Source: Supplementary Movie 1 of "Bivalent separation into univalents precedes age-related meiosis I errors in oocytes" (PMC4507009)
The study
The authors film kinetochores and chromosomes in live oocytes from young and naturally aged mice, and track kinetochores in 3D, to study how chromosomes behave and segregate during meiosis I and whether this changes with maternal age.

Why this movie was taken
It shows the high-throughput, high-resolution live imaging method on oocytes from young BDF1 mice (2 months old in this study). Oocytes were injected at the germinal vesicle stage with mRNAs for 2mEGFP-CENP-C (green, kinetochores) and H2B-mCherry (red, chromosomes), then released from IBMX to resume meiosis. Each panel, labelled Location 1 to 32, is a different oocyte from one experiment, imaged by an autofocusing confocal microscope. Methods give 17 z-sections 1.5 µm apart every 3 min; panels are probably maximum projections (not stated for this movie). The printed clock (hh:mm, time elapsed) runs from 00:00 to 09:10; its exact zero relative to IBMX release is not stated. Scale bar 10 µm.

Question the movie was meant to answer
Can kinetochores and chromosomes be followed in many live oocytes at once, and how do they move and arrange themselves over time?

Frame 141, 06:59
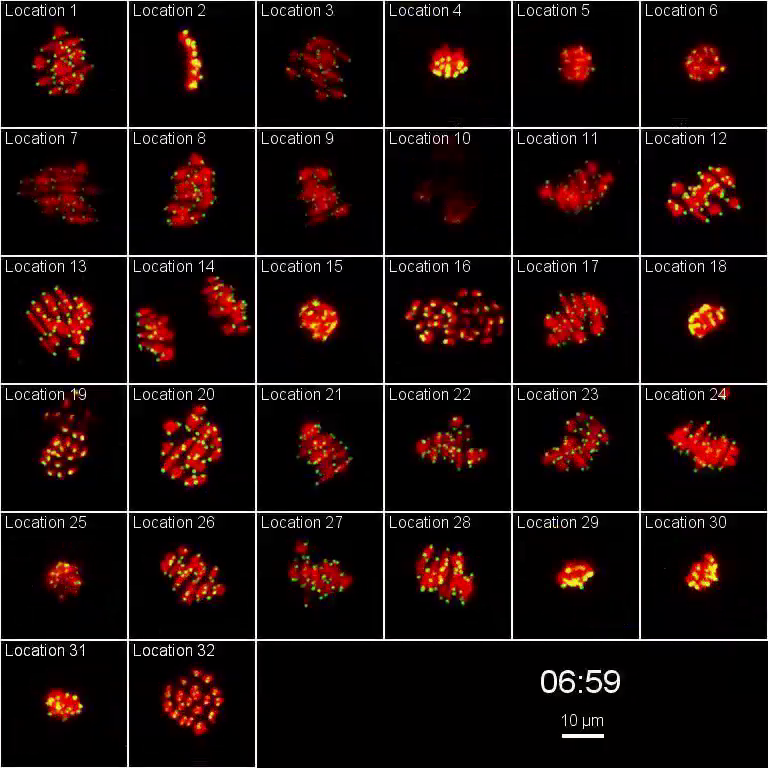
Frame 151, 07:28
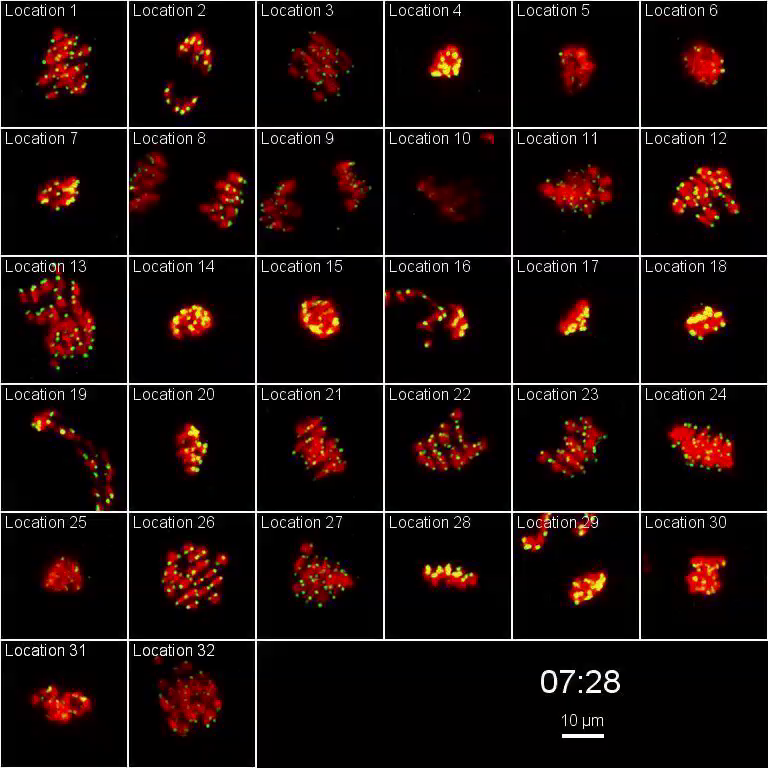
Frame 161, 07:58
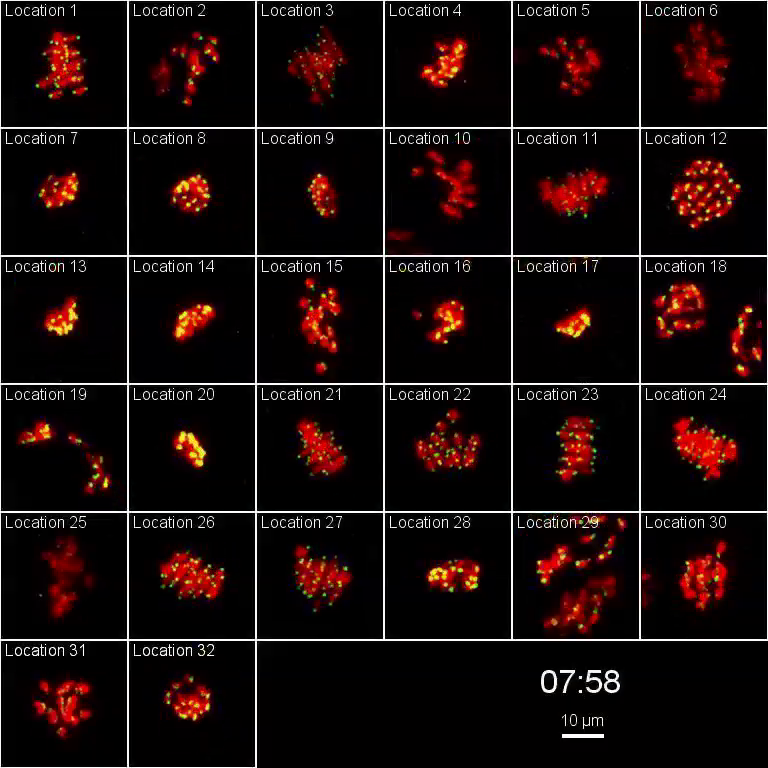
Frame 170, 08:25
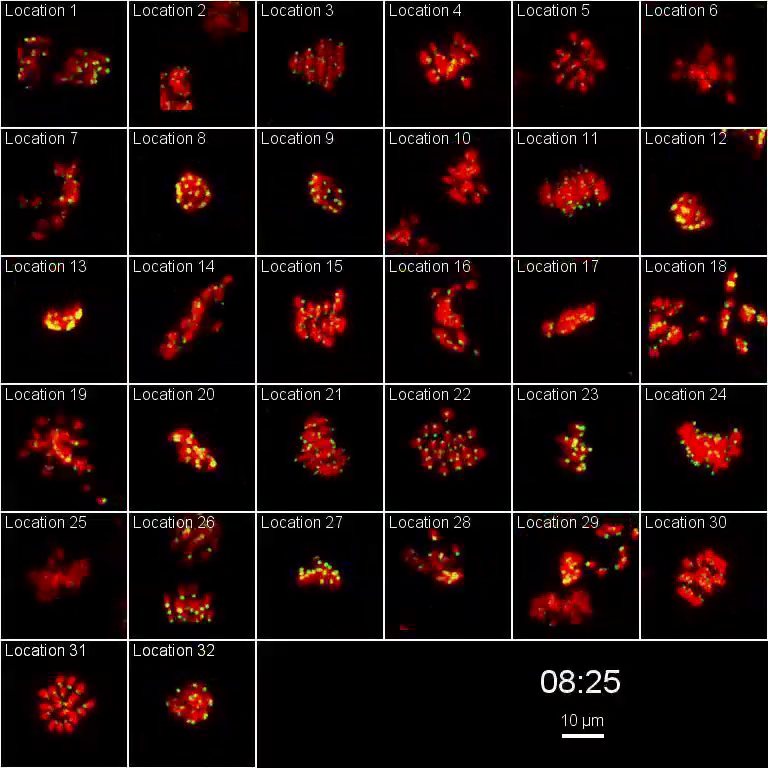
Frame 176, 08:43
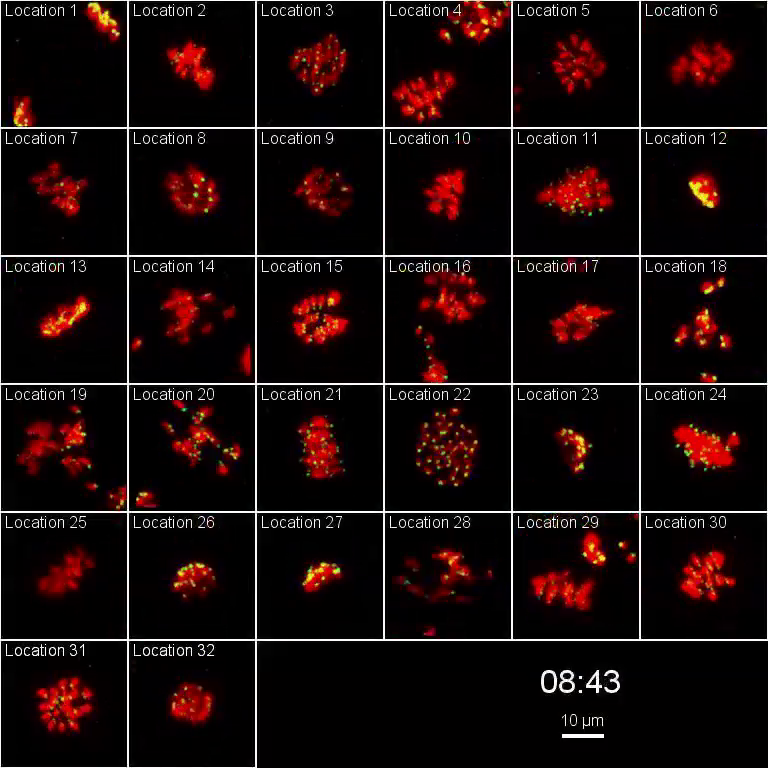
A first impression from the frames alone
The two homologue sets of one oocyte carry different CENP-C signal after anaphase I. Seen: late in the movie the coherent or banded set in 4 and 29 shows faint CENP-C, while its partner, a looser chain or clump, keeps bright foci. The notes estimate about a twofold difference at similar H2B signal. Both sets came from one spindle and had the same light exposure, so bleaching or unequal mRNA does not easily explain it. Inference: oocyte and polar body may handle the inner kinetochore differently. For example, CDK1 may rise again only in the oocyte and release or exchange CENP-C, while polar-body kinetochores stay in an anaphase-like state. A difference in focal depth between the sets is the main competing explanation.

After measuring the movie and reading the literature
Egg kinetochore dots fade; partner set stays brighter
After the first meiotic division, in 9 of 12 mouse oocytes where both chromosome sets could be seen late, the set with the look of a polar body showed brighter kinetochore dots than the set forming the second spindle; the cause is untested, and paired dots splitting in two, image filtering and focus may explain much of it.

What cannot be tested comes first: these panels are filtered, 8-bit, probably projected images without a membrane marker, so neither CENP-C amount nor polar-body identity is measured. What follows is display signal, and the sets are named by shape.

The two chromosome sets of one oocyte do come to differ. Of 12 oocytes with two measurable sets late in the movie, 9 differ by more than 1.5-fold, mostly with the loose or chain-like set brighter; 2 are near equal and Location 28 is reversed beside a defocused set. Location 4 is the cleanest: green/red 0.187 against 0.073 at similar H2B. Early pairs differ by a median of 1.29, and late exceeds early in 5 of 6 oocytes with both; Location 19 does not. Location 14 is reversed or equal in its first late frames and Location 19 is equal in the last.

The changing set is the one in the egg. In 21 of 21 scored oocytes the central set loses half of its telophase signal, median 75 min after anaphase. Three undivided oocytes do not fade at the same clock time, so bleaching is excluded. Location 4's bright set holds about what half the metaphase-I kinetochores held.

The timing is familiar. With CENP-C-EGFP, prometaphase II starts about 80 min after anaphase I and sister centromeres move to 1.6 um apart, after separase has converted sisters from co- to bi-oriented. One focus becoming two of half content is expected in the egg; a partner set that never enters meiosis II might keep fused, brighter foci (inference). The peak enhancement and background subtraction stated in Methods penalise faint foci. Locations 15 and 31 keep near-full summed signal, and remaining signal follows sharpness (rho 0.61).

Splitting alone does not suffice. Simulation lowers focus brightness to 0.57-0.69 and the sum to no less than 0.47, yet 14 of 18 usable egg-side sets are dimmer than that, 8 of 18 have a lower sum, and only 3 of 18 show 20 or more foci. Unclumping, filtering and depth may fill the gap, or part of the CENP-C may leave. I put the ordinary mixture at about 60% and real egg-side loss at just under 20%. The CDK1 mechanism is untested; CDK1 is also high in metaphase I, when CENP-C stays on.

The source paper does not report this: no text was found, and the live figures and movies that I opened end at anaphase I. The nearest opened paper has the reporter and timing, not the comparison. The decisive test is summed raw 3D CENP-C per chromosome in both sets, with a membrane marker and endogenous staining.

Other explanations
1. Real loss or exchange of CENP-C at MII entry in the egg only, about 20%. For: 14 of 18 sets fall further than simulated splitting; L4's dim set has 18k of about 47k expected (0.39) at equal red. Against: L15 and L31 show no summed loss; CENP-C stays on through metaphase I when CDK1 is also high (established knowledge), so CDK1 alone is not sufficient; the unknown filter can exaggerate a fall. Untested.
2. Focal depth or scattering alone, about 15%. For: sharpness correlation; dim L6, L25 and L2 are blurred; L28 has a defocused dim set; L13's dim set has lower red; early pairs reach 2.5 (L26) and 3.8 (L19). Against: L4 and L29 have comparable red; the fall is timed in 21 of 21.
3. Bleaching, expression or display rescaling, <2%: both sets share exposure and panel; 3 of 3 undivided oocytes do not fade.
4. Clumping concentrating foci in the bright set: plausible in L29 and L13 (compact bright sets), not in L4, whose separate foci have metaphase-I brightness.

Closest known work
Nearest: PMC6680117 (opened in passages): live mouse oocytes, CENP-C-EGFP and H2B-mCherry, anaphase I to metaphase II. Same: reporter, transition, prometaphase II onset about 80 min after anaphase, sister centromeres separating to 1.6 um, 'deteriorating first polar body'. Differs: no CENP-C intensity or egg/polar-body comparison in the passages read. PMC8629431 (opened in passages): separase cleavage of centromeric REC8 converts sister kinetochores from co- to bi-oriented after meiosis I; no polar-body intensity comparison in the passages read. PMC13679647 (opened in passages): CENP-C on homologous kinetochores in MI and sister kinetochores in MII; compares age and CENP-A depletion, not egg with polar body. PMC4823989 (not opened, abstract opening): mouse sister kinetochores stay closely associated in MI. What is left as new: the lasting difference in kinetochore signal between the two sets of one oocyte. Ten searches of open titles and abstracts found no report of it.

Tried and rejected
Bleaching or global rescaling: rejected (3 of 3 undivided controls stable or rising). Difference inherited from anaphase: rejected in 5 of 6 oocytes with both measurements, not in L19. Depth as sole cause: unlikely for L4 and L29, not excluded for L2, L13, L25, L28. Sister splitting as sole cause: came out against in 14 of 18 (brightness) and 8 of 18 (sum); the simulation acts on already filtered, 8-bit images, so it cannot reproduce the true filter. Focus counts: 20 or more in only 3 of 18. Other movies: all three stop at anaphase I. Not run: sister-pair count in the bright set (resolution and clipping), depth correction (no z data), signed tracking of each set from anaphase to the late pair (sets leave the field).

